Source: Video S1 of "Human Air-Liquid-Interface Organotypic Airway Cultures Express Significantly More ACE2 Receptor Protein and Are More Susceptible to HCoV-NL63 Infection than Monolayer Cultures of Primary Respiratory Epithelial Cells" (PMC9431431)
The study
The authors compare infection by the human coronavirus HCoV-NL63 in monkey kidney LLC-MK2 monolayers, monolayers of primary human bronchial/tracheal epithelial cells, and the same human cells grown as organotypic air-liquid-interface cultures (kept about 28 days at the interface to differentiate).

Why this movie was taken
To look at cilia motility in a living air-liquid-interface culture inoculated on its apical side with HCoV-NL63 (1 × 10^5 TCID50/mL, 6 h, then rinsed and kept at 37°C). It is a single greyscale-looking panel of transmitted light, apparently without any fluorescent marker; cultures were viewed on an inverted microscope. Cultures were checked every 24 h up to 96 h after inoculation, but the time point of this video, frame interval and scale are not given.

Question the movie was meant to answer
What does ciliary motion look like across the surface of a culture inoculated with the virus?

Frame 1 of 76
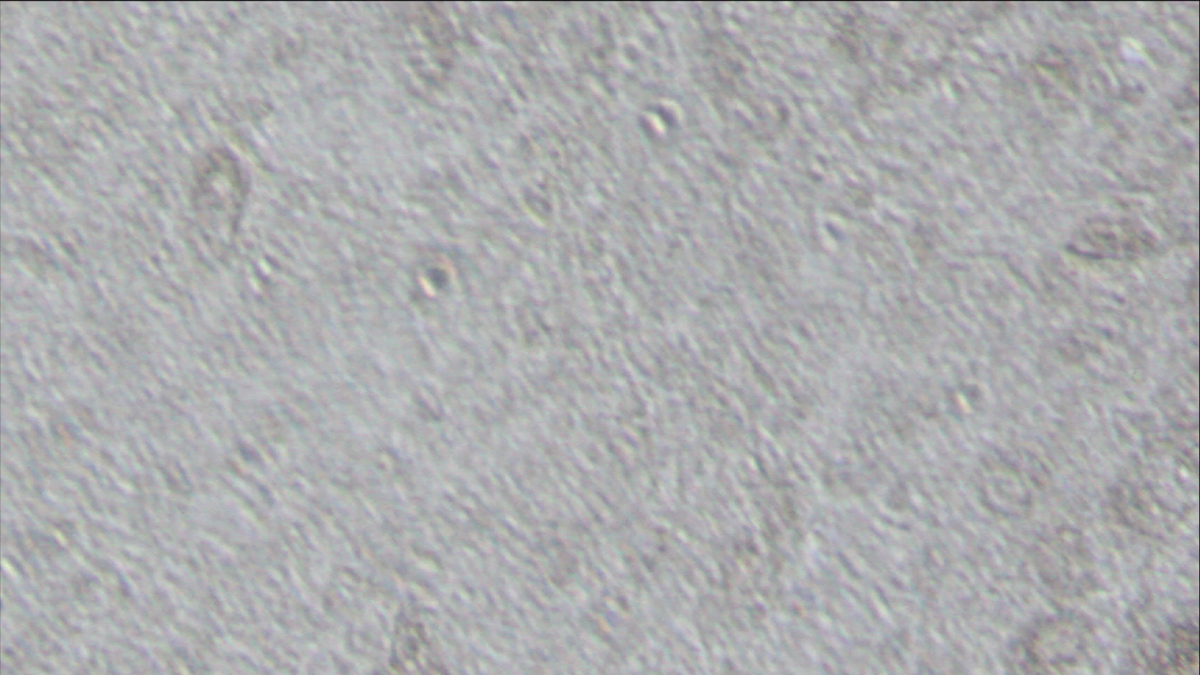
This culture is a model airway lining: basal cells sit on a porous support beneath secretory cells and ciliated cells that face the air. In such epithelia, each ciliated cell carries a couple of hundred motile cilia. Axonemal dyneins slide the microtubule doublets past one another to bend each cilium, typically around ten times a second, and neighbouring cilia coupled through the surface fluid beat slightly out of phase, moving mucus along. HCoV-NL63 enters through ACE2, which other work places largely on the apical surface of ciliated cells, so infection could strike the very cells that drive clearance. The movie asks whether they still beat, and whether any loss is patchy or general.

At this moment the epithelium looks like a continuous sheet without obvious gaps. Refraction alone gives the contrast, and the fine, streaky grain sharing one slant over much of the field may come from the apical surface with its cilia, though the support and optics could add to it. A few small refractile bodies and larger oval outlines are probably mucus droplets, vesicles, or rounded or shed cells; such features also occur in uninfected cultures, so they don't reveal infection. One still frame cannot show beating; only flicker or particle movement in later frames can.

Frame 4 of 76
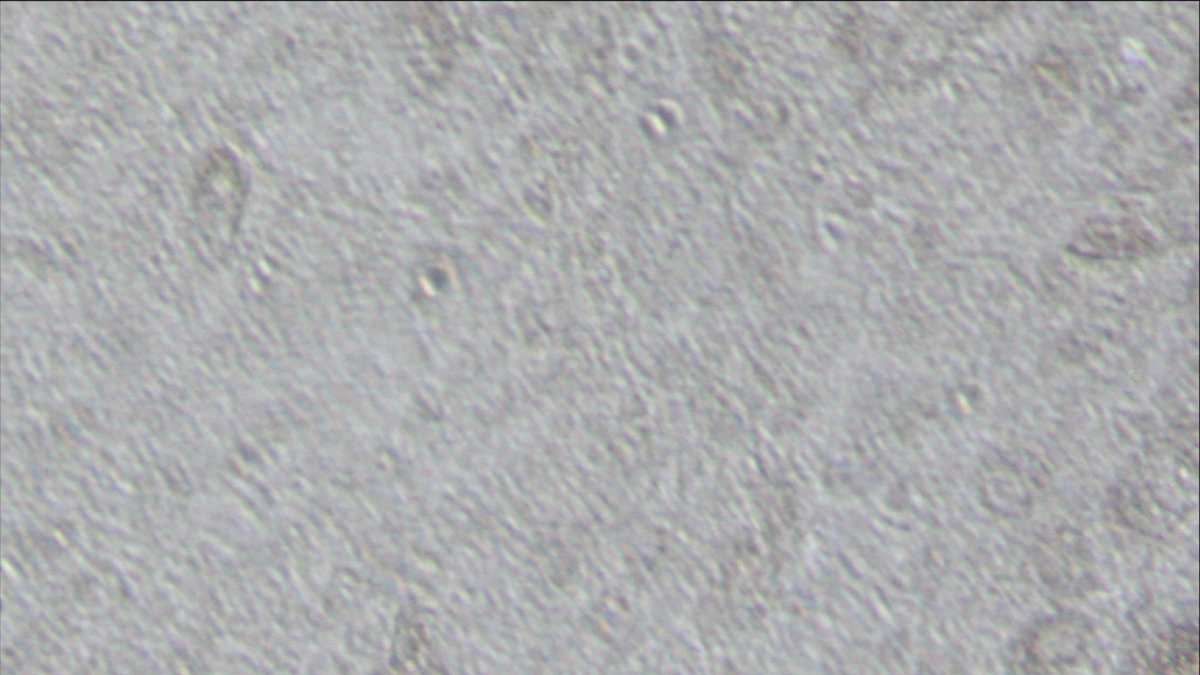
Ciliated cells are probably already beating, but only in small, separate patches. Across these first frames the apical texture changes well above image noise at roughly ten spots: one in the middle of the sheet, one against the oval outline with another just beyond it, and a row of spots toward the slender streaked body. Each spot is about the size of the oval outline, as expected if one or a few ciliated cells sit among secretory cells.

Between the patches, the slanted grain stays fixed, so most of it is probably cell texture, support or optics rather than moving cilia. The refractile bodies also hold their places, so nothing is visibly swept along. With so few frames, the spots show movement but not yet a rhythm, so ciliary beating is the likely reading rather than a proven one.

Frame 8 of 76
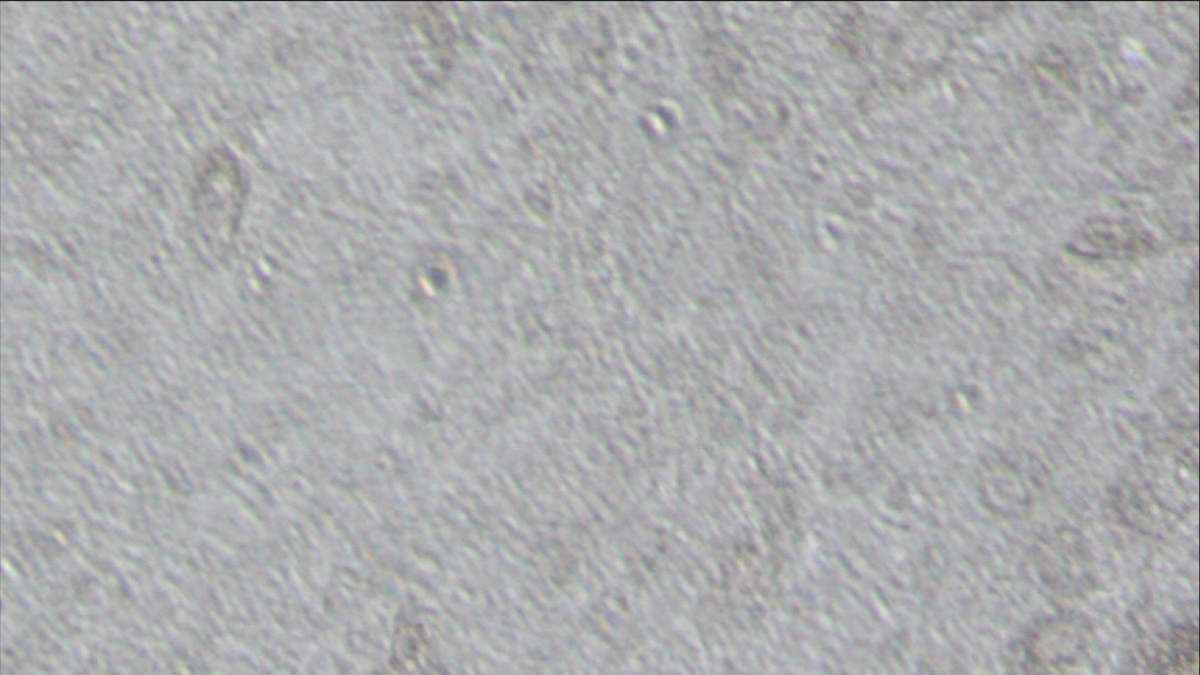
The same patches of epithelium keep moving while the cells around them stay still, which is what anchored ciliated cells should do. In the middle of the sheet, the short streaks within one patch rearrange from frame to frame beside a crescent-edged body that does not move, and the patch against the oval outline shifts too. Image noise would not keep returning to the same cell-sized spots.

The patches do not change together. Airway cilia on different cells usually run at their own phase and rate, so this disagreement fits independent beating and argues against a shake of the stage or a flicker of the lamp. The refractile droplet or cell lies in a quiet area and shows no more change than noise. Motility here is patchy, and nothing yet says whether the quiet areas have lost cilia, never had them, or are covered by secretory cells.

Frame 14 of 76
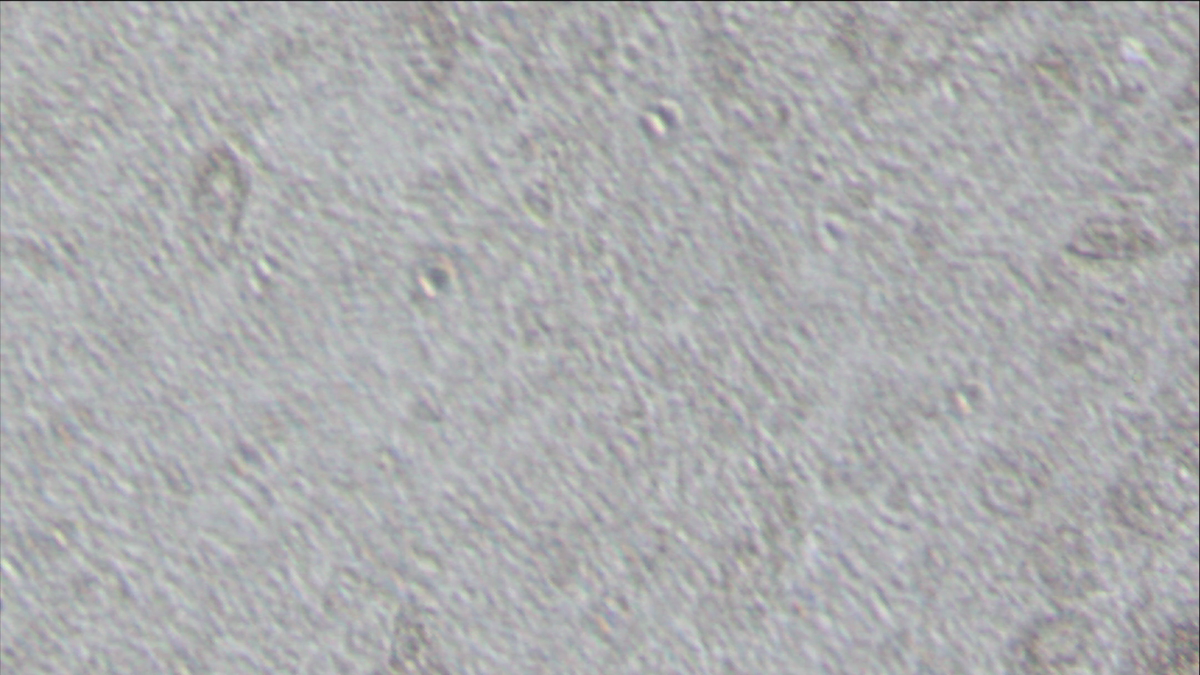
Ciliated patches now show a rhythm. The patch just beyond the oval outline has swung back and forth about every five to six frames, while the patch in the middle of the sheet is slower, at roughly eight. Repeated reversal at a fixed place is hard to explain except by beating cilia, since debris would drift and noise would not keep time.

Two smaller patches on the far side of the droplet also stir at the end of this stretch. The oval outline is informative because cilia beat right against its edge, yet it neither rocks nor shifts. It is probably built into the cell layer or firmly stuck to it, rather than lying loose on the surface. The refractile droplet or cell sits away from any beating patch, so its steadiness says nothing about whether cilia work.

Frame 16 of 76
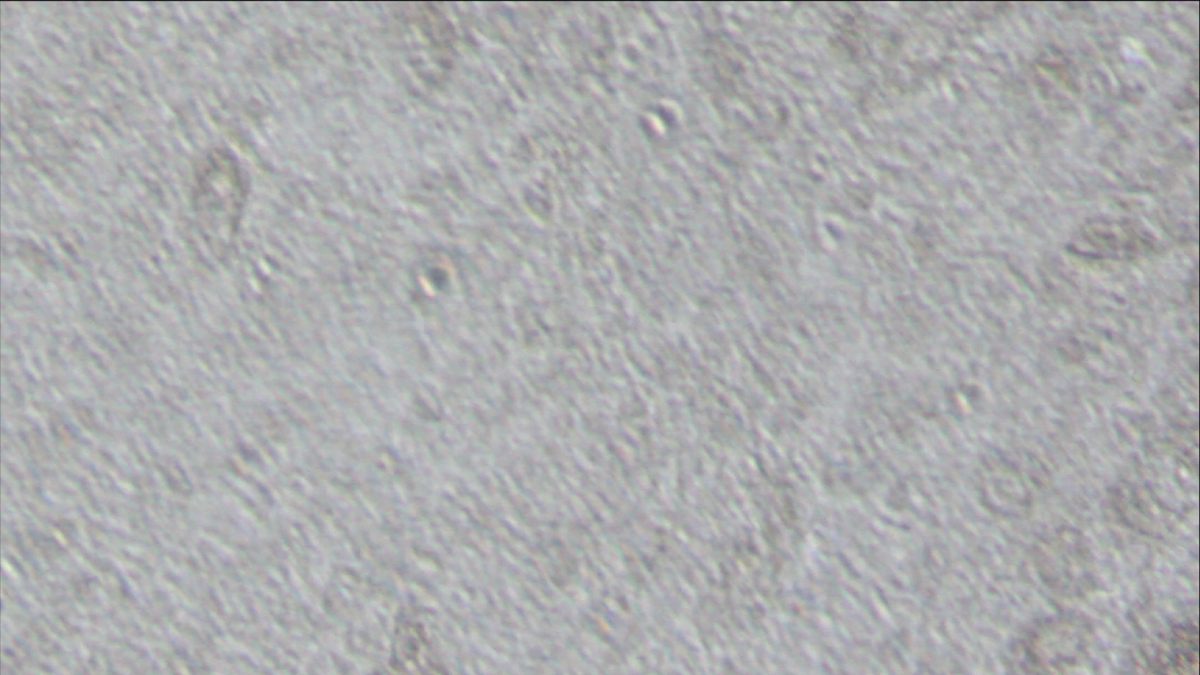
The ciliated patches go on beating: over these few frames the middle patch, the patch against the oval outline and the row of patches toward the slender body all change pattern again, and the two smaller patches beyond the droplet swing back from their earlier excursion. The cells between them hold still, with none rounding up or detaching, though such changes usually take minutes to hours.

Within a single patch, neighbouring streaks brighten and darken out of step. That could be cilia on one cell beating at slightly different phases, or simply one moving texture seen as alternating light and dark lines; the scale is too coarse to tell. It does show that the signal is movement of fine structure and not a change in overall brightness.

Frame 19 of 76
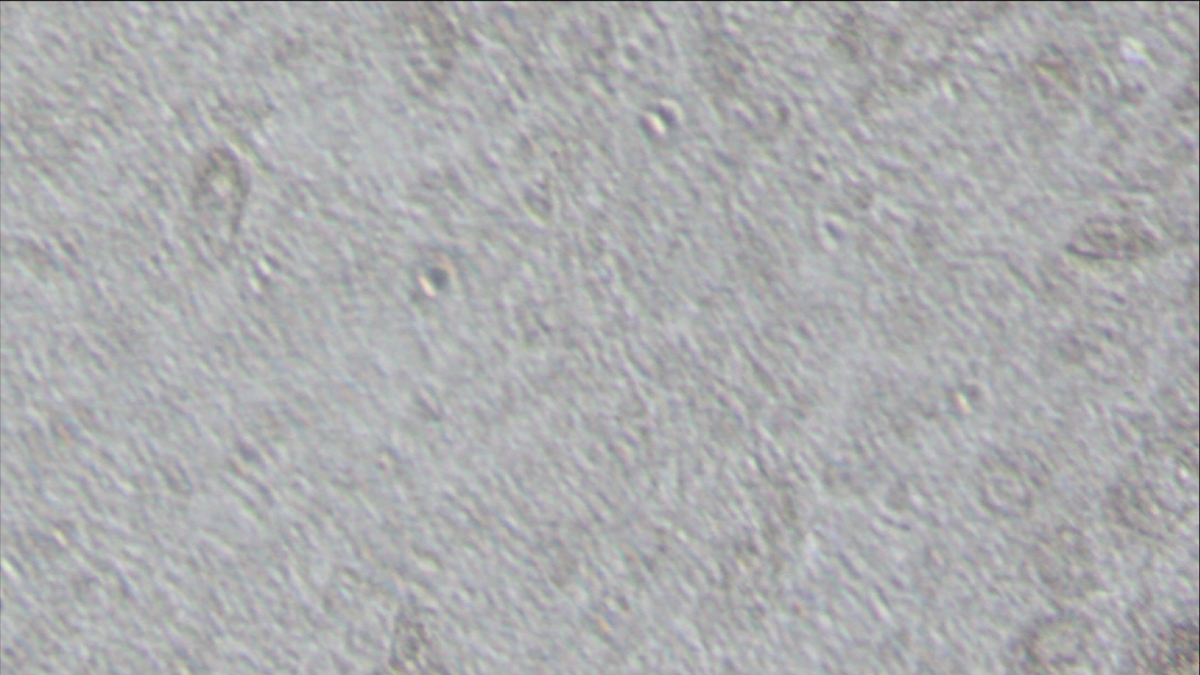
Ciliated patches keep beating without visibly moving anything. The patch against the oval outline completes another short swing, while the oval, the paired small bodies and the refractile droplet or cell keep their places and the sheet shows no shared sway.

The bodies are poor reporters of flow. Most lie well away from a beating patch, and the smallest do not jiggle as loose particles in watery fluid would, so they are probably held in mucus or inside cells. In other airway cultures, even beads placed on the surface stay still over areas without ciliated cells [PMC5799192]. The lack of transport therefore means either that nothing loose is in view or that these scattered patches are too few to drive a stream. It does not mean that the cilia are idle.

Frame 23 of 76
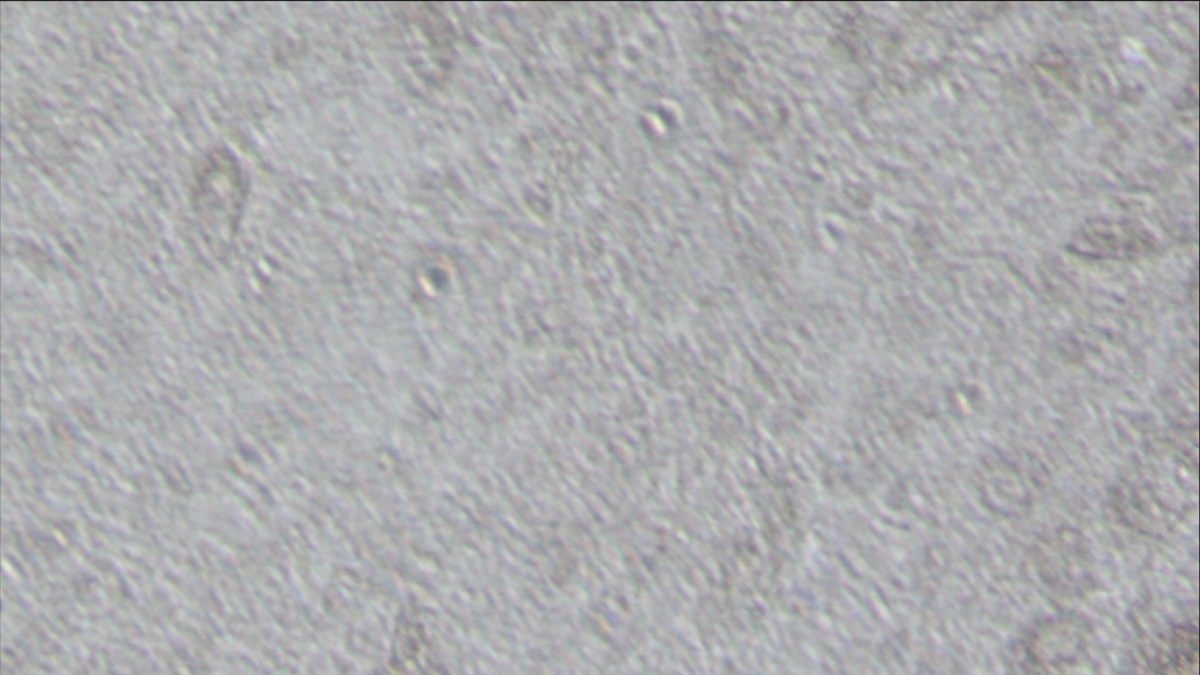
Ciliary beating continues at the same patches, now long enough to compare their pace. The patch just beyond the oval outline has repeated about every five to six frames, the one against the oval every seven to eight, and the small patches beyond the droplet move much less often. Each cell group seems to keep its own beat.

Real rates cannot be given because the frame interval is not stated, and some frames simply repeat the one before. If the file plays at about 30 frames a second, the two faster patches would beat roughly four to six times a second, slower than typical airway cilia, as might happen in cells cooled on the microscope stage. Cilia beating faster than the camera samples could also appear slow, so this pace is only apparent and cannot be blamed on HCoV-NL63.

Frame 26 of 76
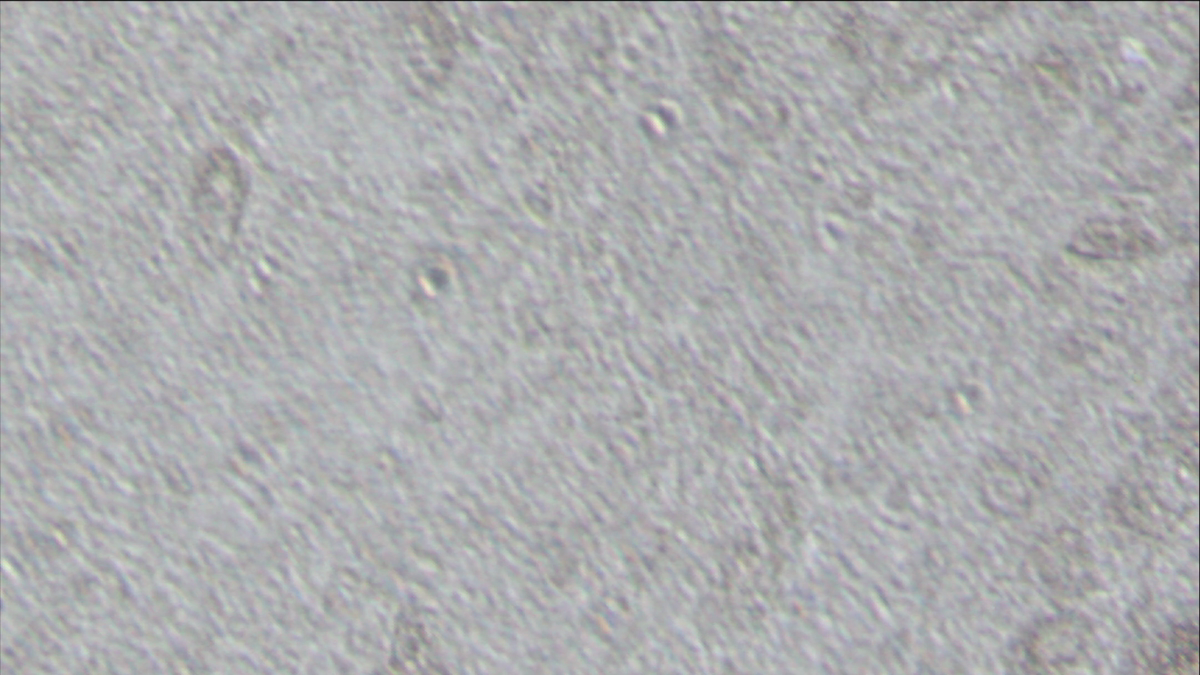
The patch in the middle of the sheet is beating, and its fine streaks swing over once more while the coarser streaks around it stay put. It is one of the largest active areas in view, so it may be several ciliated cells side by side; its parts do not keep a single common rhythm, which would fit neighbours that are only loosely coordinated.

The row of active patches toward the slender body is also still moving. Because activity returns to the same anchored places, it marks which cells carry working cilia, while the wide quiet areas between them probably belong to secretory cells or poorly ciliated cells. Uneven ciliation of this kind is common in air-liquid-interface cultures, so the gaps alone do not point to viral damage.

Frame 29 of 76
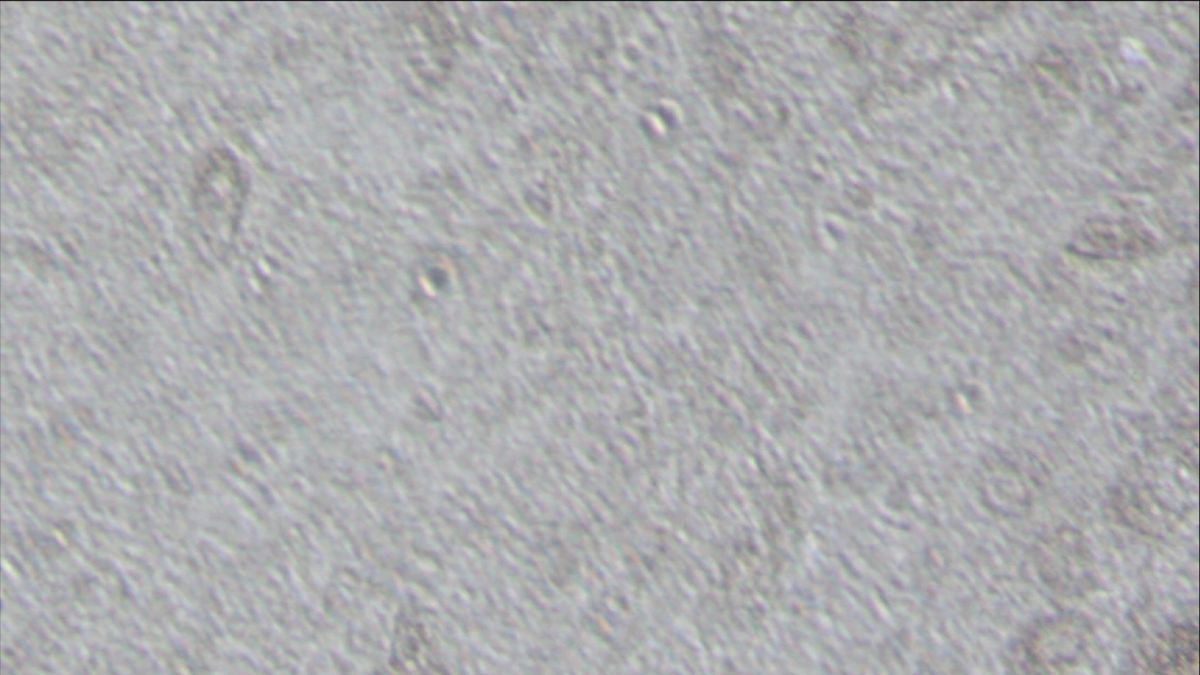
Ciliated patches continue to beat, and the slender streaked body marks a quiet region by contrast. It keeps its pointed outline and inner lines, with no fringe-like flicker at its edge, while the row of patches nearer the middle of the sheet changes pattern frame by frame. The slender body could be a shed or flattened cell or a fold of mucus; whatever it is, no active cilia touch it.

One small patch at the end of that row behaves differently: over the last dozen or so frames it has slowly relaxed back from an excursion instead of swinging quickly. That may be sluggish or intermittent cilia, or mucus being dragged over them. A mixture of brisk and slow patches could reflect differing cell maturity, mucus load or infection, and the frames do not separate these.

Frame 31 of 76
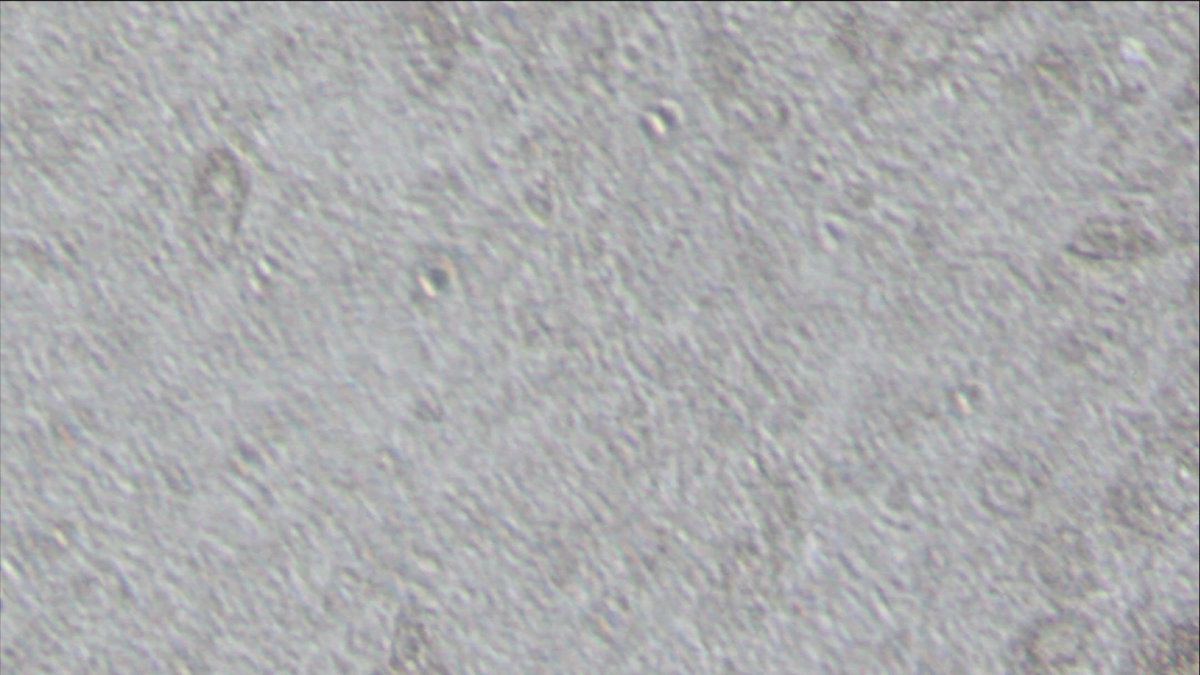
The ciliated cells remain active in the same patches, and the contrast between moving and fixed texture now helps separate cilia from background. Within the patches, streaks exchange light and dark over a few frames; outside them, the slanted grain runs unbroken across the sheet and does not change. In differentiated airway cultures ciliated cells lie among secretory cells, so ciliary texture should come in cell-sized areas, and that is how the moving texture is arranged.

The uniform slant shared by most of the field therefore probably comes from the support, the cell layer or the optics. Its steadiness is not evidence of stalled cilia. The slender streaked body and the refractile body near it stay still, in an area without detectable beating.

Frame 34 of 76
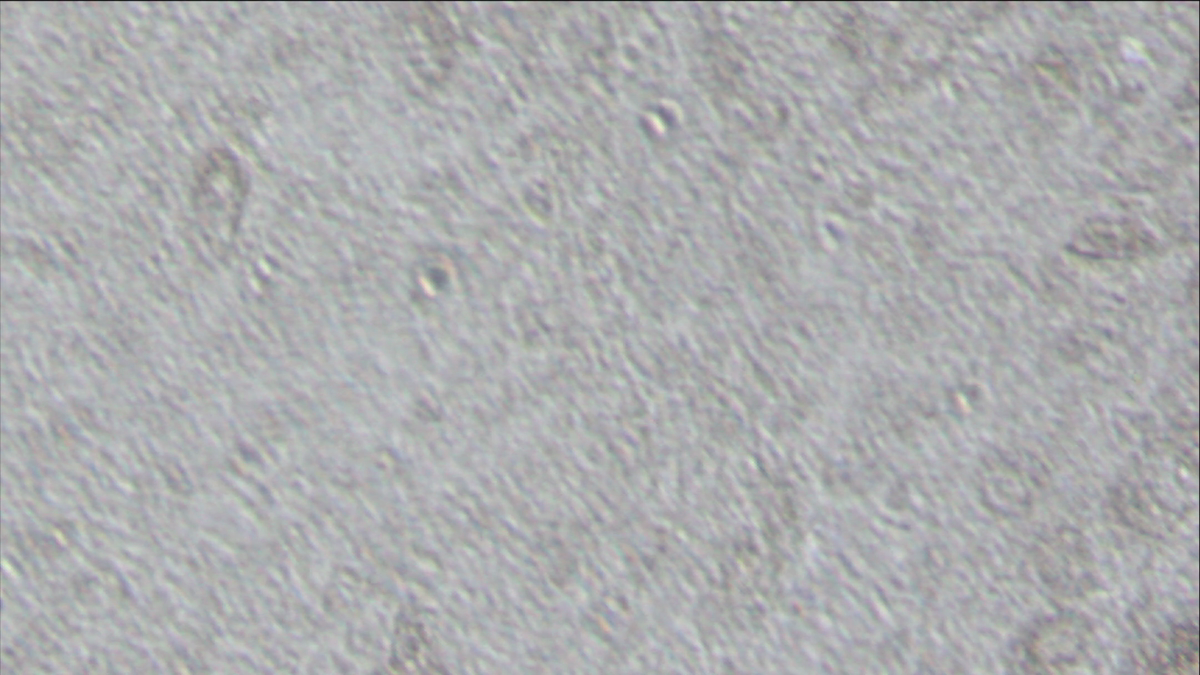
The ciliated patches keep beating elsewhere in the sheet, but the area of rounded, ringed outlines below the slender streaked body shows none. These outlines keep their places and inner rings, and nothing at their edges flickers.

They could be swollen or rounded cells, secretory cells, or vacuoles within the layer. In other airway preparations, a loosened ciliated cell whose cilia still beat often rocks or spins; none of these does, so any that are loose probably lack working cilia. Their shape is not evidence of viral damage, because secretory and shedding cells in uninfected cultures can look similar, and none forms or detaches here. What has become clear is regional: working cilia are concentrated away from these outlines. Whether the quiet region was ever ciliated is unknown.

